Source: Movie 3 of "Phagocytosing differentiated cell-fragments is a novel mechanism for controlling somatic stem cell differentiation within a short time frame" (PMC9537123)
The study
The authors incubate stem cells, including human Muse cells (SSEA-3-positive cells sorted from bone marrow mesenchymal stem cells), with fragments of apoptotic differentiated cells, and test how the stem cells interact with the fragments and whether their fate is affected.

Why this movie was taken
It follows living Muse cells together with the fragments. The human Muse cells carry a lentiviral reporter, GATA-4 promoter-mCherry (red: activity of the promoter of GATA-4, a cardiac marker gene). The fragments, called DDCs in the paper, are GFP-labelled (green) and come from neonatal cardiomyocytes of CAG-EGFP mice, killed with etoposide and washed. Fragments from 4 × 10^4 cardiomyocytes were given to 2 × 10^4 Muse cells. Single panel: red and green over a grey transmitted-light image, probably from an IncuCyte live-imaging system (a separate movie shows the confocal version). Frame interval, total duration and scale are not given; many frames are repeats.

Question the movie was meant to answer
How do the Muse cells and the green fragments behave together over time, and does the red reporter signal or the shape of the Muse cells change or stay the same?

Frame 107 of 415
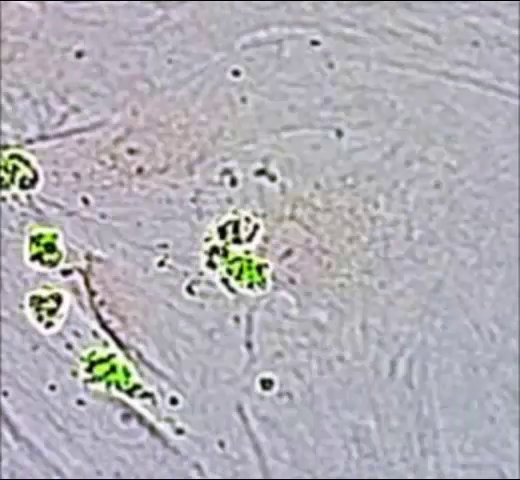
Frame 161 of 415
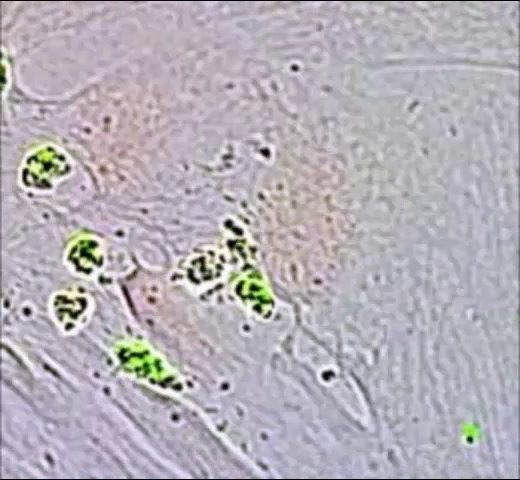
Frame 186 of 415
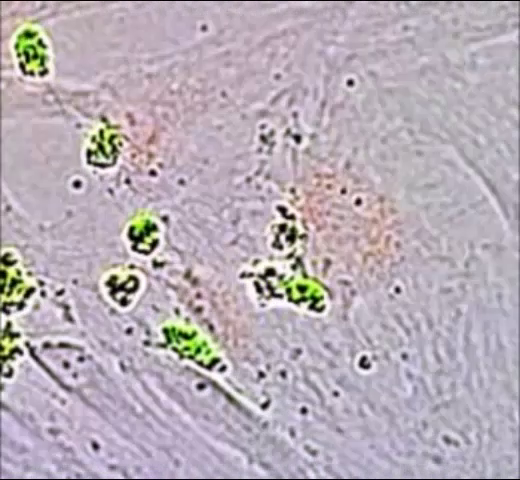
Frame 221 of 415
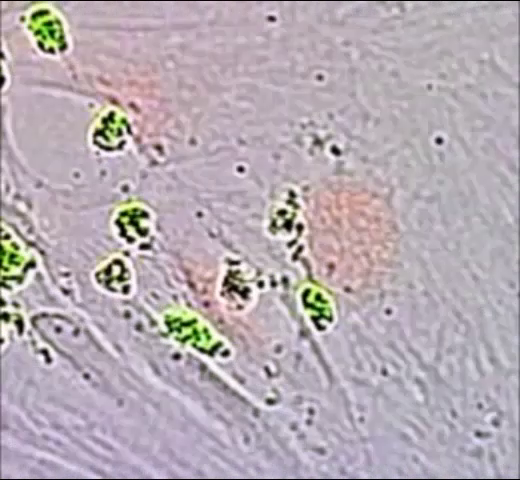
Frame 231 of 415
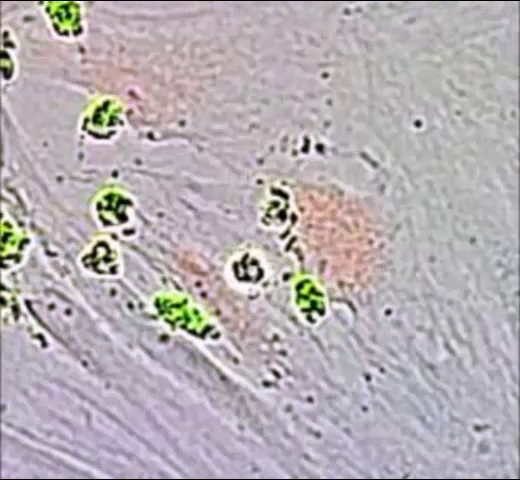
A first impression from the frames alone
GATA-4 reporter rises gradually in several Muse cells while they keep contact with cardiomyocyte fragments. Seen: haze is faint at 1-107, clearer around 119-231, and strongest in compact cell bodies at 306-415. It outlasts the image-to-image swings, and areas without haze stay pale. Inference: mCherry accumulates in several neighbouring cells on a similar time scale, as expected if fragments or a shared culture condition raise GATA-4 promoter activity. Narrowing of cells contributes to density, and lysosomal autofluorescence or exposure drift could add signal. There is no fragment-free control in this movie.

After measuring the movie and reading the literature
Heart-gene reporter brightens in three stem-cell areas
In one two-day movie, all three red stem-cell areas grow about two to three and a half times redder, though only two of them stay beside fragments of dead heart cells throughout; the source paper already shows this rise, and the movie alone cannot say what causes it.

What cannot be tested comes first. No movie shows these reporter cells without fragments, and no untransduced cells are shown with them. So this movie cannot say why the red rises.

That it rises is measurable. The 415 frames hold about 83 real images, spanning 48 h by Fig. 3A. After masking fragments and removing a smooth background, 3 of 3 red areas brighten: the right-hand one 3.5-fold in integrated signal, the upper-left and wedge-shaped ones about 2-fold. The course is uneven, with early dips and a late fall in the right-hand area.

Drift is present but insufficient. The whole field reddens by about 5 units and some swings are shared, yet noise stays near one unit and five cell-free discs show no consistent rise, although one went from 1.9 to 3.2. Shape explains part of the peak brightness: when the right-hand area narrows, its area falls 5% and its integrated signal rises 23%. The upper-left area spreads, so its integral is less secure.

Three parts of the account need narrowing. Red is above every cell-free disc in the first ten images, in 30 of 30 comparisons, so 'newly expressed' is too strong here. The time scales differ: the wedge is late by both measures, while the order of the other two is uncertain. And contact is not general: the right-hand area lies within 3 px of green in every image, the wedge within 5 px in 80 of 83, but the upper-left in only 20 of 83. The wedge touches fragments yet rises last, so contact alone does not set the timing.

Movie 4 gives 1 of 1 followed cell: no red at first, then strong red, while all 23 neighbour detections stay at background. This supports real reporter protein, but its dark start does not match the starting haze in Movie 3. Whether the dark neighbours engulfed fragments is unknown.

The paper already draws this conclusion from this very field. Its population data support a fragment effect: human GATA-4 message appears with apoptotic but not intact cardiomyocytes, and falls when uptake is blocked; medium, extract and vesicles were ineffective. The nearest other opened papers are a review from the same group and a study where engulfment impaired stromal differentiation.

What is left as new is a measurement on compressed video in three areas of one field. Interest is low.

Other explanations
1. Exposure or colour drift as main cause, about 5%. For: the whole field reddens by about 5 units and detrended swings correlate between cells (0.44, 0.24, 0.23). Against: steady noise, null discs, late C.
2. Shape change or focus as main cause, about 8%. For: B's area grows 1.6-fold, so its integral is insecure (95th percentile still rises 1.7-fold). Against, for A: from frames 262-296 to 310-345 area falls 5%, integrated signal rises 23%, 95th percentile 38%. So narrowing adds to peak brightness only.
3. Autofluorescence from debris, lysosomes or culture, about 12%. Not tested in this channel in vitro; the sham tissue control concerns Movie 7. Movie 4's dark neighbours argue against a general effect, but whether they engulfed debris is unknown.
4. Culture time or a leaky, slowly maturing reporter as the driver of real mCherry, about 30% (overlaps with the best explanation; it is a rival on cause). For: baseline in 30 of 30 comparisons and A's early start. Against: neural-first cells show no mCherry (Fig. 3E), though that is another treatment and not a fragment-free control.

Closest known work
PMC9537123 (opened), the source: same movie, same conclusion. Left as new: only the measurement, namely baseline haze, unequal timing, and contact in 2 of 3.
PMC11983611 (opened, passages): review from the same group, states that Muse cells adopt the type of cell they engulf; no new reporter kinetics in the passages read.
PMC10349065 (opened, passages): marrow stromal cells that engulf dead cells lose bone differentiation; related process, opposite outcome, no GATA-4.
PMC7815535 (abstract only): cardiomyocyte exosomes induce cardiac genes in stromal cells; different vehicle, while the source found vesicles ineffective in Muse cells.

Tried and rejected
My earlier by-eye statement that a green fragment sits on B from about frame 178 is not upheld: B's haze is usually 13 px from green after that frame. The order A, then B is also withdrawn as firm, because intervals overlap in one measure. Whole-frame colour was uninformative. Automatic components merged cells, so regions were hand-seeded; B and C identities are uncertain in about the first 50 frames. Engulfment cannot be judged in this overlay.

